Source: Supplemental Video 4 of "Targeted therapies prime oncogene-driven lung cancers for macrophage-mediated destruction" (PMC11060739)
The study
The authors culture human lung cancer cells carrying driver mutations with primary human macrophages, grown from donor blood monocytes with M-CSF, and test drugs against the driver mutation and antibodies that block CD47, a cancer cell surface protein that binds an inhibitory receptor on macrophages.

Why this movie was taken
It is one of four long-term coculture movies (vehicle, gefitinib alone, anti-CD47 alone, both together). This is the well given both gefitinib, an EGFR inhibitor (1 µM in these assays), and anti-CD47 antibody (10 µg/mL). The cancer cells are PC9, an EGFR mutant line, expressing GFP (green). Macrophages are present but unlabelled. Single panel, whole-well imaging of the GFP channel, one image every 4 h. The printed clock runs from 0 to 4 d 4 h in the usable frames, although the legend says 8 days. Scale bar 1.00 mm; printed field 2.86 x 2.87 mm.

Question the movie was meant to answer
How does the GFP+ cancer cell population change over days with macrophages and both treatments?

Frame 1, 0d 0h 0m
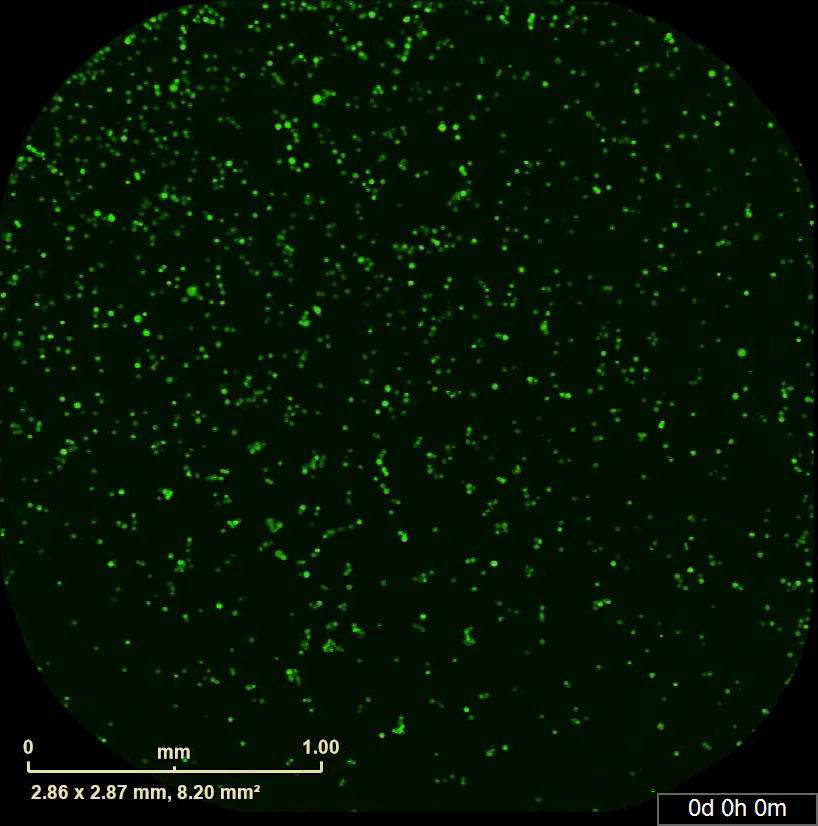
PC9 lung cancer cells share this well with human macrophages, and two restraints on the cancer cells' removal are being tested together. PC9 cells depend on mutant EGFR, whose constant signalling through ERK and AKT keeps them dividing and holds back apoptosis. In other work on this line, gefitinib silences that signal, causing G1 arrest and BIM-dependent death, though some drug-tolerant cells usually survive. CD47 on the cancer cell engages SIRPα on the macrophage, which recruits SHP-1 and SHP-2 phosphatases and restrains engulfment. Anti-CD47 blocks that brake, and its Fc region may also engage macrophage Fc receptors, depending on the antibody's isotype.

GFP marks only the cancer cells, so the macrophages lie unseen in the dark spaces. Lost signal could mean death, detachment or digestion after engulfment, and this channel alone cannot easily separate these.

At time zero the cancer population is abundant but sparse: many hundreds of cells, mostly single and round, roughly 20 µm across, with some small clusters and short chains. The round shapes suggest recently seeded cells that have barely spread, and the denser patch toward one side of the well probably reflects uneven settling. A few irregular clusters may already be adhering. No treatment effect can be judged yet.

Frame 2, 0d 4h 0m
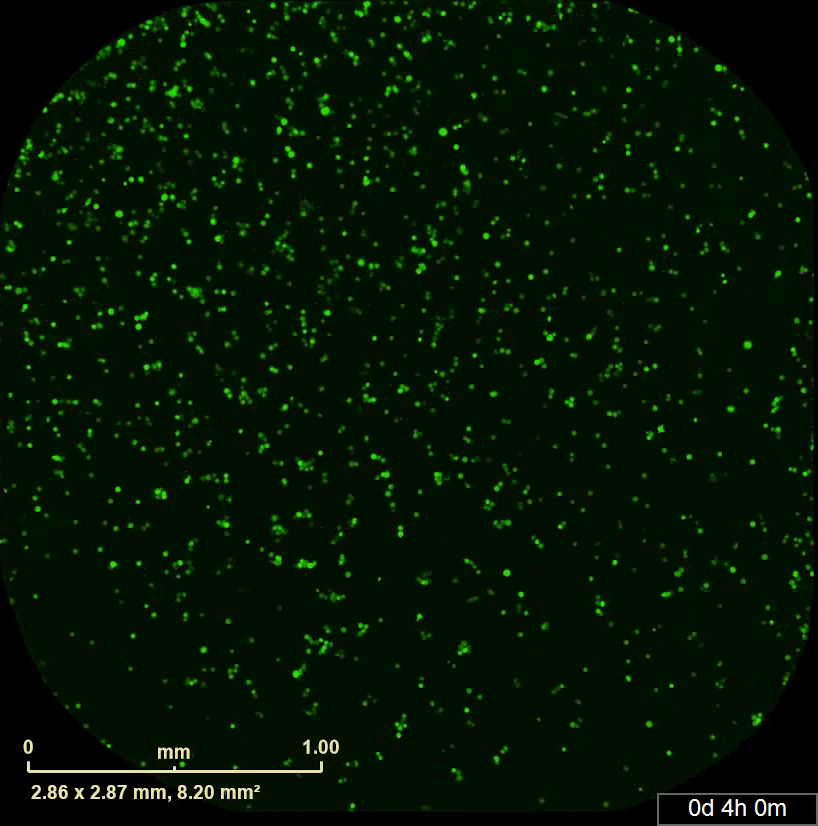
The cancer population comes through the first four hours without obvious loss, and the cells are mainly settling and rearranging. Many hundreds remain, still densest in the same part of the well. Individual positions have shuffled, but a few larger clusters and a short chain can still be recognised nearby, so some groups are probably already anchored while other cells drift or crawl. Pairs and small clumps look somewhat more common, perhaps from PC9 cells sticking together or unseen macrophages gathering them. Most cells are still round, and only a few faint, elongated ones hint at spreading.

In other work, gefitinib shuts off EGFR signalling within about an hour, but BIM-dependent death usually takes a day or more, so intact numbers now are expected. Anti-CD47 can promote engulfment within hours, yet a swallowed cell can keep glowing until phagosome acid and proteases destroy its GFP. Early engulfment therefore cannot be excluded, but large-scale clearance has not begun.

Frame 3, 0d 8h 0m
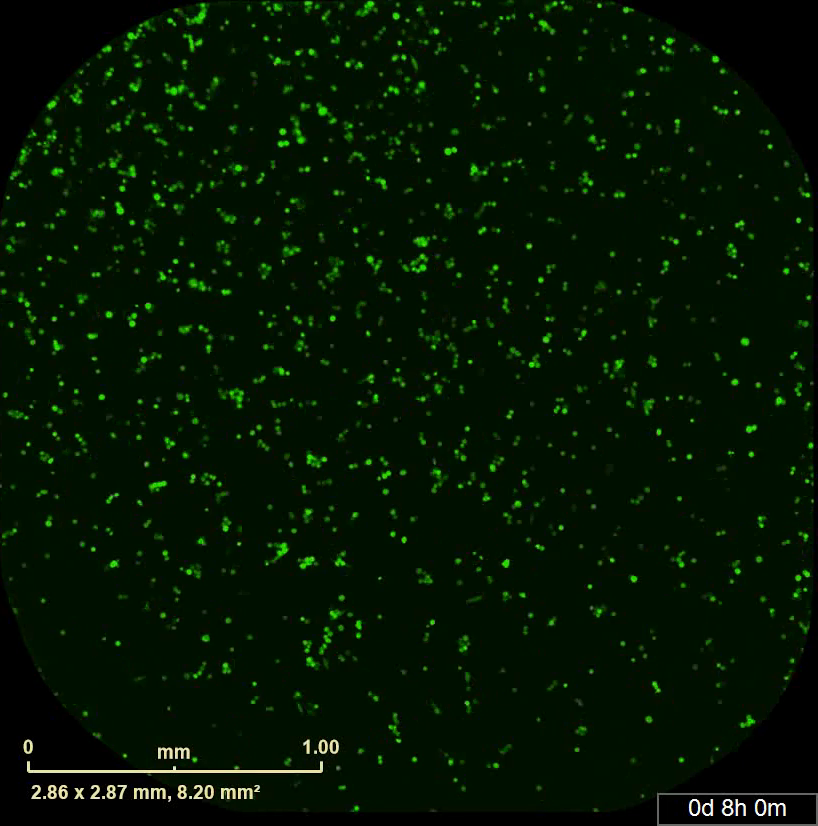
The cancer cells are gathering into groups: by 8 h, scattered singles have given way in places to clumps, short chains and a few arcs or rosettes of round cells packed around a dark centre. Fewer separate objects therefore need not mean fewer cells, and many hundreds still keep their GFP, with no region of the well cleared.

The arcs could be cells held around, or inside, an unlabelled macrophage. In other work, macrophages crawl, collect targets and can engulf several when CD47 is blocked. PC9 adhesion or bridging of neighbouring cells by the bivalent antibody could also build these groups, and GFP alone cannot decide. Most cancer cells remain round. In the companion wells given vehicle or gefitinib alone, also with macrophages, many PC9 cells are already flattening by 8 h, while the well given anti-CD47 alone holds the same round, clumped cells. The round state therefore goes with the antibody rather than with gefitinib, in one well per condition, so macrophage capture or an antibody effect on adhesion is likelier than poor attachment. Substantial killing is still not evident.

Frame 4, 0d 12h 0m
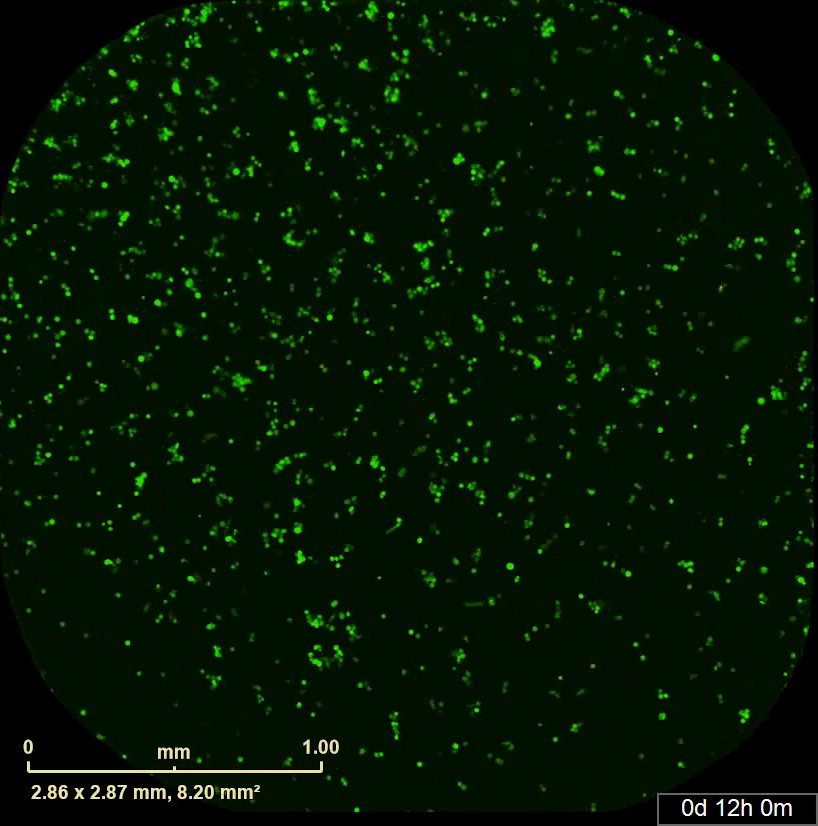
The cancer cells keep being drawn into groups, but the population is not yet collapsing. Clumps look somewhat larger and more compact by 12 h. Near the middle of the denser region, an irregular clump has become a crescent of round cells around a dark space several tens of micrometres wide, large enough for one or more unlabelled macrophages. A neighbouring large clump seems to have shifted about 50 µm while staying together, as if hauled by a crawling macrophage, though drift or regrouping between frames is possible. This modestly favours macrophage gathering over simple PC9 stickiness, without proving engulfment.

A few cells are anchoring: one large round cell toward the well's edge is now dim and elongated in the same place, probably flattening so its GFP spreads over more area, and one faint elongated cell has held its position since 8 h. Many hundreds still glow, so neither gefitinib-driven death nor phagosomal digestion has visibly thinned the population.

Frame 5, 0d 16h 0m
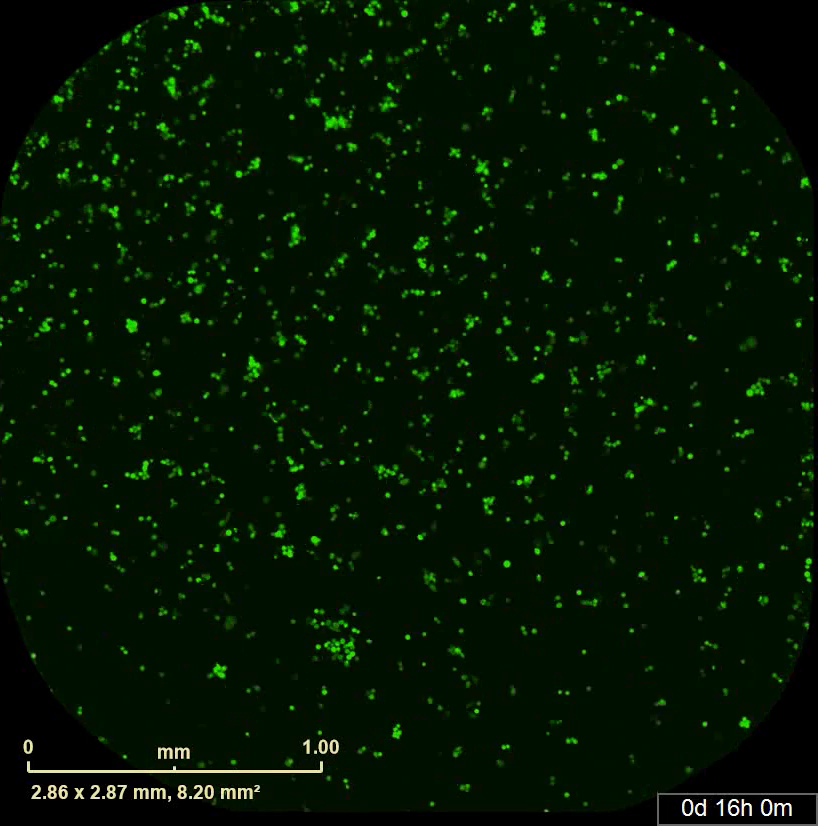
The groups of cancer cells are being remodelled rather than simply growing: some tighten while others open, and the share of GFP held in large clumps, about 30%, is no higher than at 12 h. The crescent in the denser region has drawn into a compact clump, and toward the sparser side a ring of round cells has filled in to become a pack of roughly 20, while a neighbouring group has loosened. Another large clump has moved about 50-60 µm. Unseen macrophages probably pull these cells together, and may already hold some inside. The packed cells are still distinct and well lit, so they have not lost their GFP to digestion, but cell-cell adhesion or antibody bridging could also compact them.

Attachment looks insecure: the straight, elongated cells seen at 12 h are no longer recognisable in place, and the flattened cell near the edge is fainter and rounder. They may have retracted, moved or begun dying. Many hundreds of cells still glow, so neither gefitinib nor CD47 blockade has yet produced wholesale loss.

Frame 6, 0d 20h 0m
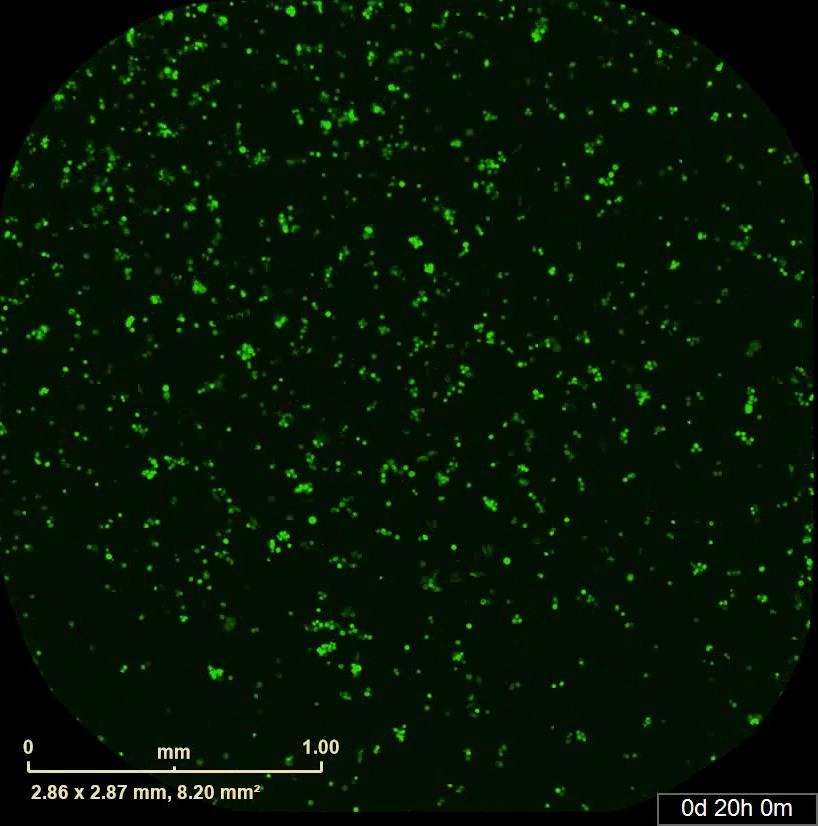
The cancer cells' groups are still being remodelled, some tightening while others come apart. In the denser region, two neighbouring loose clumps have become compact knots, and the row of cells beside them is gone, with a small cluster now near its place. Another large clump has moved about 60 µm and rounded up. Yet the pack of roughly 20 on the sparser side has split into smaller clumps and a row, and a further clump has loosened.

Such mixed, local movements fit many unseen macrophages pulling cells in different directions, and fit less well with PC9 stickiness or antibody bridging alone, which should mainly compact groups. Weakly held cells and fluid drift could still contribute.

Many hundreds of cells keep their GFP, and most remain round rather than spread. The first dip in signal appears now: the area showing detectable GFP is about 10% below its 8 h level, and nearly all of that fall is in the denser half. Tighter clumping could account for part of it, so early clearance is possible but not yet established.

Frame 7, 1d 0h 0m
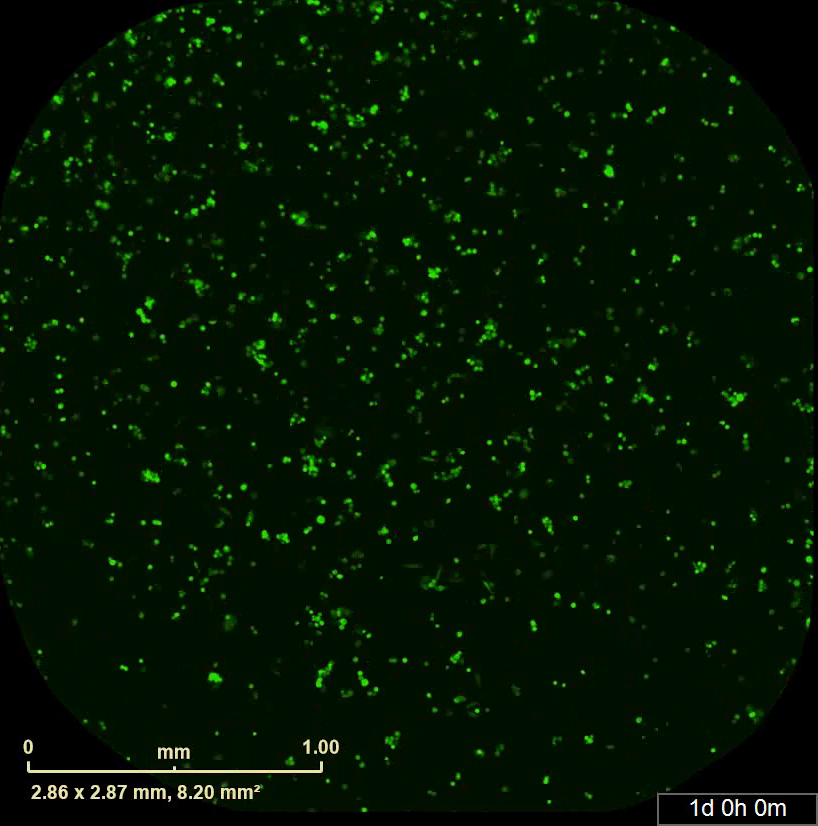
The cancer population has begun to shrink, and the loss starts where it was densest. The area of detectable GFP is now nearly a fifth below its 8 h level, down by about a quarter in the denser half but by less than a tenth in the sparser half, and large clumps are becoming fewer rather than absorbing the missing cells. In the companion well given gefitinib alone, total GFP is rising at this time, so bleaching or gefitinib-driven death alone does not explain the fall. Macrophages freed from the CD47 brake are the likelier agents, and in other work, on B lymphoblasts, anti-CD47 led macrophages to engulf cells that were still alive (PMC5617392).

Some cancer cells meanwhile appear to be flattening onto the well floor. The loose, dim cluster in the sparser half has gained a straight process about 70-80 µm long, with faint spindle shapes beside it, so the poor attachment I inferred at 16 h does not hold everywhere. These are probably PC9 cells spreading, which thins their GFP, but some may be macrophages faintly lit by swallowed cargo.

Regrouping continues in both directions, again fitting macrophage traction.

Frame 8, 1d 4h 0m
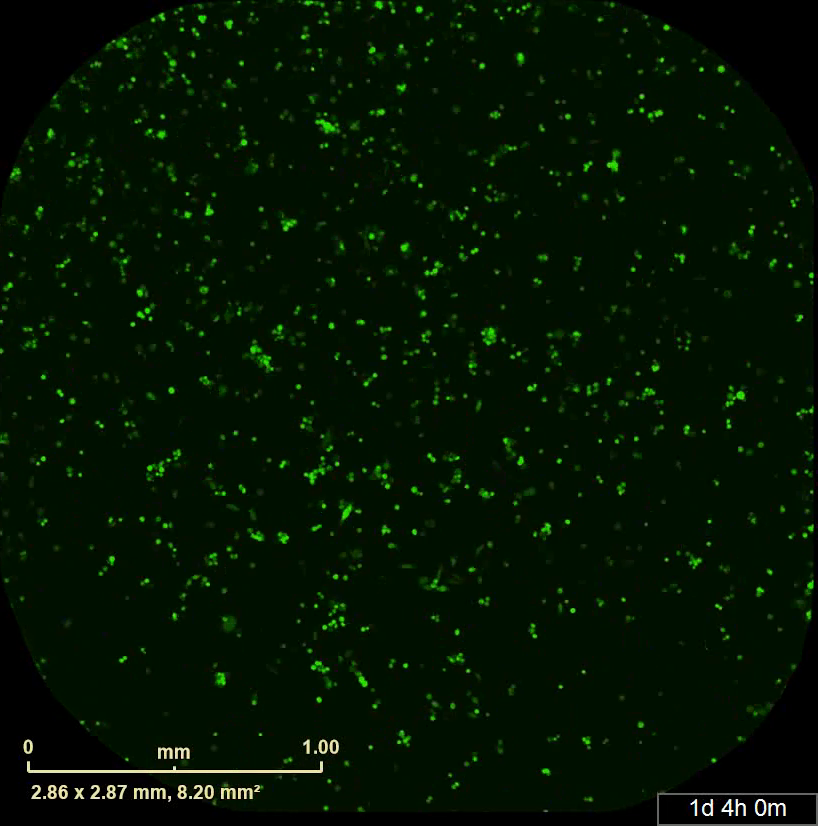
A minority of PC9 cells are holding on to the well floor and spreading, while the population around them thins. The dim cluster with a straight process keeps its place and its spindle-shaped neighbours, which supports anchored cells over a passing alignment. Nearer the middle, a bright spindle roughly 60-70 µm long has appeared about 90 µm from where a large round cell was last seen. It may be that cell, now spread and moved, though 4 h gaps leave its identity uncertain. Its strong GFP favours a living cancer cell over a macrophage faintly lit by cargo.

Elsewhere a compact clump has become one bright round cell inside a ragged, dim halo. This could be neighbours flattening, or a macrophage holding partly digested cells; a broad, dim, persistent body in the sparser half is equally ambiguous.

Groups still exchange cells: one loose clump has tightened into a round pack, while a compact one has opened into a chain. Many hundreds of cells remain, but net loss is now clear: detectable GFP covers nearly 30% less area than at 8 h, with more than a third gone from the denser half and about a seventh from the sparser half.

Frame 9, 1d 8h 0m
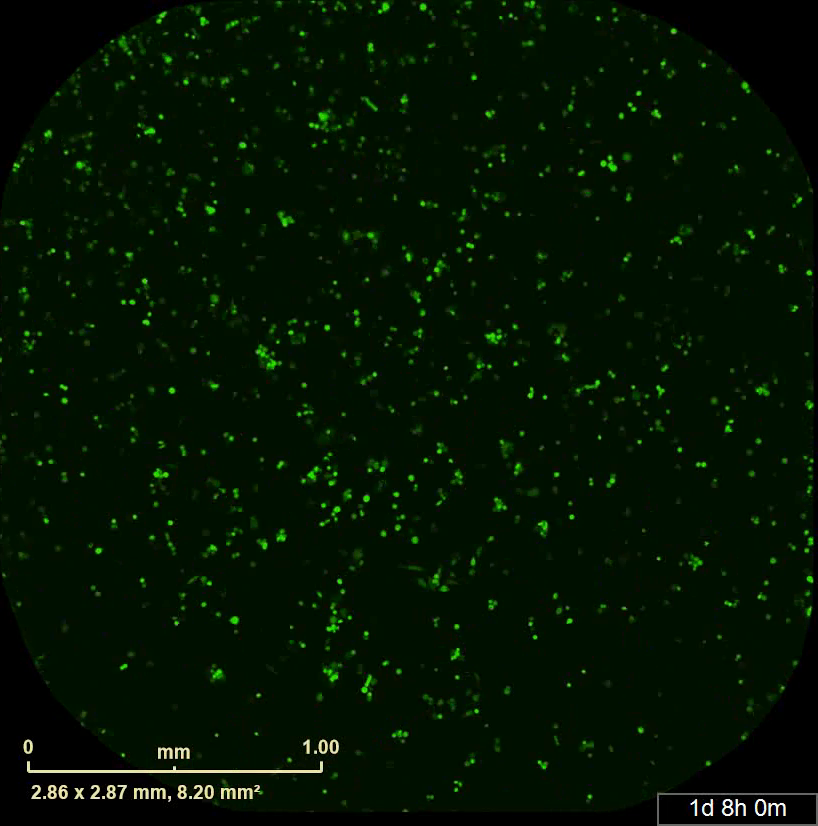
Some cancer cells can spread and then round up again, so attachment here seems reversible. The broad, dim body in the sparser half has been replaced, almost in place, by one compact, bright round cell. This favours a flat, living PC9 cell that retracted over my suggested macrophage with partly digested cargo, although a new arrival could have replaced it. The bright spindle near the middle is gone too, with round cells where it lay. Rounding could precede division or death, or reflect weak adhesion.

The anchored, dim group is instead extending, with a longer spindle on one flank and a curved line of elongated cells on the other, so a minority keeps spreading despite gefitinib.

The denser region is being depleted: it has lost about half of the bright cells it held at 8 h, whereas the sparser half has lost only about a tenth. Flattening cannot explain much of this, because few cells there are spread, and a focus or lamp change should have hit both halves. Killing, digestion or detachment remain, and the pattern fits macrophages acting locally. Hundreds of cells still glow, and the compact round pack has loosened again.

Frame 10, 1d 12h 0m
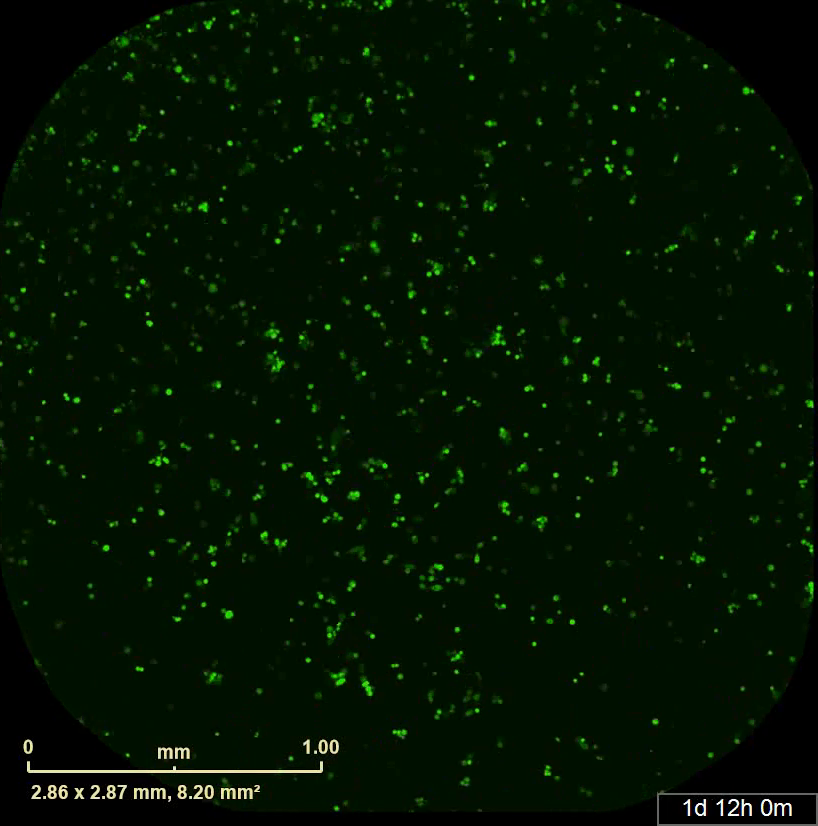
The cancer cells that looked best anchored have lost their spread shape, so attachment is more fragile than I described at 1 d 8 h. In the sparser half, the group with the long spindle and flanking curve of elongated cells is now mainly a loose cluster of round, separate cells, with only fragments of the curve left. Retraction as gefitinib withdraws EGFR survival signalling, or macrophages pulling cells free, could cause this, but neighbours may also have moved in. Mitotic rounding of so many cells together is unlikely.

Near the middle, a broad, faint body has elongated from about 60 to about 100 µm. It may be a flat PC9 cell or a macrophage holding digested GFP.

The large central clump has drawn into a tight knot, while the loose group beside it has condensed into a second one about 100 µm away, again fitting traction. Hundreds of cells still glow, but the decline goes on: detectable GFP covers a little over half its 8 h area, and less than half in the denser region, where the remaining cells are also dimmer.

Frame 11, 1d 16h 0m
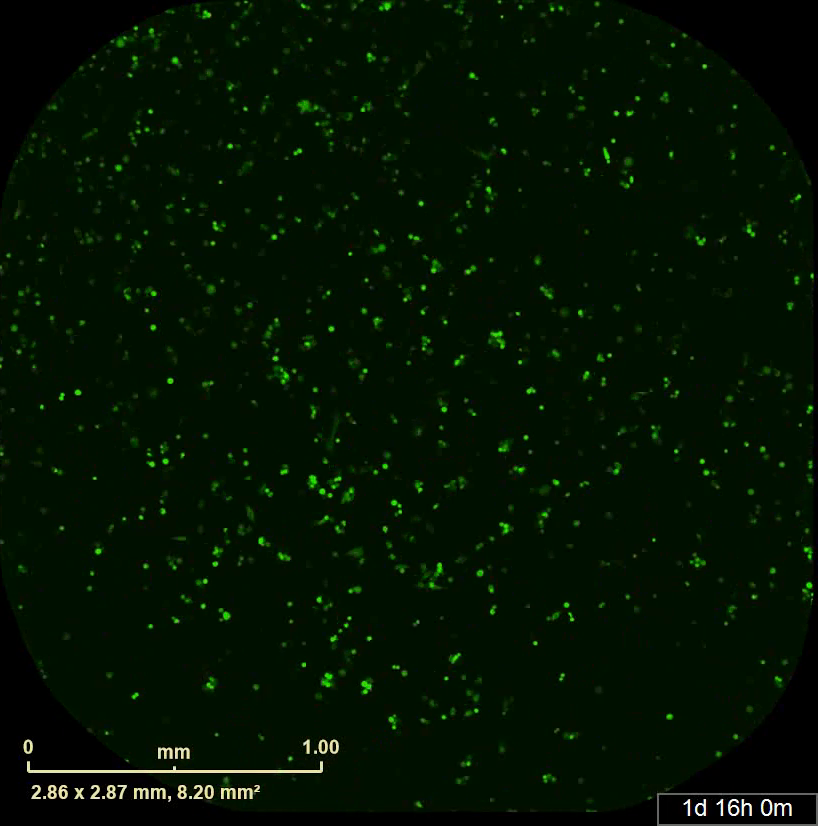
More of the cells carrying GFP are now elongating, so the loss of spreading at 1 d 12 h was temporary and I made attachment sound too fragile. In the sparser half, the loose cluster of round cells has drawn together again, with thin, straight edges that look like cells stretched on the well floor. New dim spindles and flattened bodies lie nearby, and a bright rod roughly 60 µm long has appeared beside a small group in the denser region. That rod is probably a spread, living PC9 cell, perhaps one tolerating gefitinib for now, though aligned neighbours could look similar.

The faint body near the middle has narrowed and stretched further, to about 120 µm. Such a long, dim cell could be a thinly spread PC9 cell, but also a migrating macrophage holding residual GFP from swallowed cells.

Most cells remain round, and the population has fallen to about half: some 540 cells can be told apart, against about 1,040 at the start, and detectable GFP covers half its 8 h area. In the companion well given gefitinib alone, cells have not thinned at all by this time, so drug-driven death by itself is an unlikely cause.

